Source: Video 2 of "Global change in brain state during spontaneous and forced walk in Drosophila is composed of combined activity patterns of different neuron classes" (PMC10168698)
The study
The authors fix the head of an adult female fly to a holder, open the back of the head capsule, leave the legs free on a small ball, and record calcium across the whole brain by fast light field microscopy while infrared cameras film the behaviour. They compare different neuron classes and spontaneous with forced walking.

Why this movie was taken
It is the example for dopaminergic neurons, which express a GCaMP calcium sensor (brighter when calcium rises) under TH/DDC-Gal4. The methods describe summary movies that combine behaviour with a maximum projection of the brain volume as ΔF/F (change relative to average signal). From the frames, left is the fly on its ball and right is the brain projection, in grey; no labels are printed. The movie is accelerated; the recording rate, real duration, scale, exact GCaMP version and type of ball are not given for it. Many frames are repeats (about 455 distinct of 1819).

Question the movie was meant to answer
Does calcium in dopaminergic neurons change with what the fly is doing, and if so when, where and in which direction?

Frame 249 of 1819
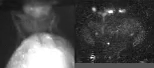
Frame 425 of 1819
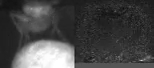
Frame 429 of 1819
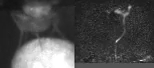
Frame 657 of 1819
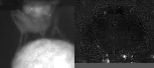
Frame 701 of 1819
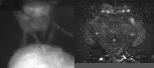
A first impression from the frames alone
Mirror-image partners burst independently and take turns being the active one. Seen: one fork fills from dorsal arbor to near the midline at 429 and 986 while its mirror neurite is dark. The opposite arbor lights alone at 519, and my notes record it alone at 549, 861, 1165, 1261, 1365 and 1489. The first dominates early and at 985; the second dominates the long rest after about 1165. At 1557 parts of both appear together. Established: left-right homologues often share input. Inference: intrinsic bursting, or lateralised inputs with slow shifts in excitability, would explain this better than one common command. Many of these bursts come with no visible step, which the broad movement response does not explain.

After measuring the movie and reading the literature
Mirror-image brain cells burst independently at rest
In one resting fly recording, matching forked neurons on the left and right of the brain fired calcium bursts with no measurable coordination; a second recording showed the same shape but could not settle whether the two sides are independent.

Between walks, two large forked cells stay active in this recording of dopaminergic and serotonergic neurons. Each has a soma-like spot, a dorsal arbor and a neurite curving down towards the midline. They light singly in frame after frame: right at 181 and 429, left at 549, 861, 1165, 1261, 1365 and 1489.

What is not shown comes first. The cause was not testable. A projection cannot count cells per side, and the camera cannot see antennae or proboscis. The second recording does not settle the claim, and part of it speaks against it.

In Video 2 independence at rest holds. Of 25 rest bursts, 20 had no partner burst within 8 file frames. Each neurite follows its own soma (r=0.78, 0.65) and not the opposite one, and left against right is r=0.00. The test could have failed: a quarter of shared signal gives p=0.006. Less comfortable numbers are a dorsal arbor correlation of 0.16 (p=0.057) and shared rises in walking (neurites 0.35). Bursts do not follow visible motion.

Turn-taking is not supported. Overlap is 7 samples against 4.7 by chance, the late left dominance is p=0.20, and alternation is p=0.052. Both sides are lit at 537, 553, 1153 and 1497.

Video 5 repeats the shape, with right soma, fork and neurite mapping as one unit. Its timing is mixed. Over the whole movie the somas correlate weakly (r=0.24, p=0.023) and 11 of 20 bursts find the partner active. At rest r is -0.03, but the test would miss a quarter of shared signal. So I claim independence for one pair in one recording, not for the cell type. Coarse checks of the octopamine and serotonin movies found no fork.

The source paper has catalogued the cell. Fig 6 draws SLP-SMPproj as a dorsal band with two curved descending neurites, a close match, and the supplement lists it for TH lines. Left and right appear as separate components, with low walk R2 and no significant turning bias. None of the figures opened plots the pair's timing at rest. The nearest earlier paper, Aimon 2019, already reports behaviour-unrelated activity in TH/DDC flies. What remains new is one measured near-zero left-right correlation.

This is a real, clean observation, a new case of a known kind. Comparing the two SLP-SMPproj time series at rest in all nine dopaminergic flies would decide whether it is a rule.

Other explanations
1) Both fire together, one hidden: 3% for Video 2. Against: both can be lit, own somas, r=0.00 with tested sensitivity.
2) Weak shared drive, stronger in walking: 35%. For: Video 5 whole-movie r=0.24, p=0.023 and 11 of 20 bursts with partner active; walking r=0.35 in Video 2. Against: zero at rest in Video 2, where 25% sharing would have shown.
3) Active avoidance: 8%. For: p=0.052 alternation, one negative cross pair in Video 5. Against: overlap not below chance in either movie.
4) Unseen one-sided movement of antenna, proboscis or leg: 10-15%. No motion excess, but only a rear view at tiny display size; untested.
5) Movement, bleaching or display artefact: under 2%.
6) Several cells per side acting as a bundle: 35%, not separable here.
7) Known descending dopamine pair: under 3%, somas are in the posterior SEZ. Lateral neurosecretory cells: shape idea only, unconfirmed.

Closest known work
PMC6395010 (Aimon 2019; passages opened; its supplementary figures and movie could not be viewed): nearest. Same method, same TH+DDC drivers; reports 'more background activity unrelated to behavior' than with TH alone (S7 Movie), spike-like signals in TH/DDC voltage components (S26 Fig), and asynchronous left-right steps in nodulus and protocerebral bridge. Left as new: a measured near-zero left-right correlation at rest for this forked pair, in one recording.
PMC4393157 (passages opened): left and right dopamine neurons burst, but with leg movement and with SEZ somas.
PMC11384003 (passages opened): anatomy of neurosecretory cells, no activity.
PMC5919781 (abstract only): a serotonergic pair, different subject.

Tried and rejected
Turn-taking (overlap 7 against 4.7), dominance switch (p=0.20), alternation (p=0.052, helped by the 533-553 episode) not supported. Motion trigger not found. Dorsal arbors dropped as the main test because other dorsal signal overlaps them; they gave r=0.16, p=0.057. My first account of Video 5 ('a few near-coincident bursts') was too favourable; counted, it is 11 of 20 soma bursts with the partner active. Left lower neurite in Video 5 gave no clean map. Literature searches found nothing on this pair.

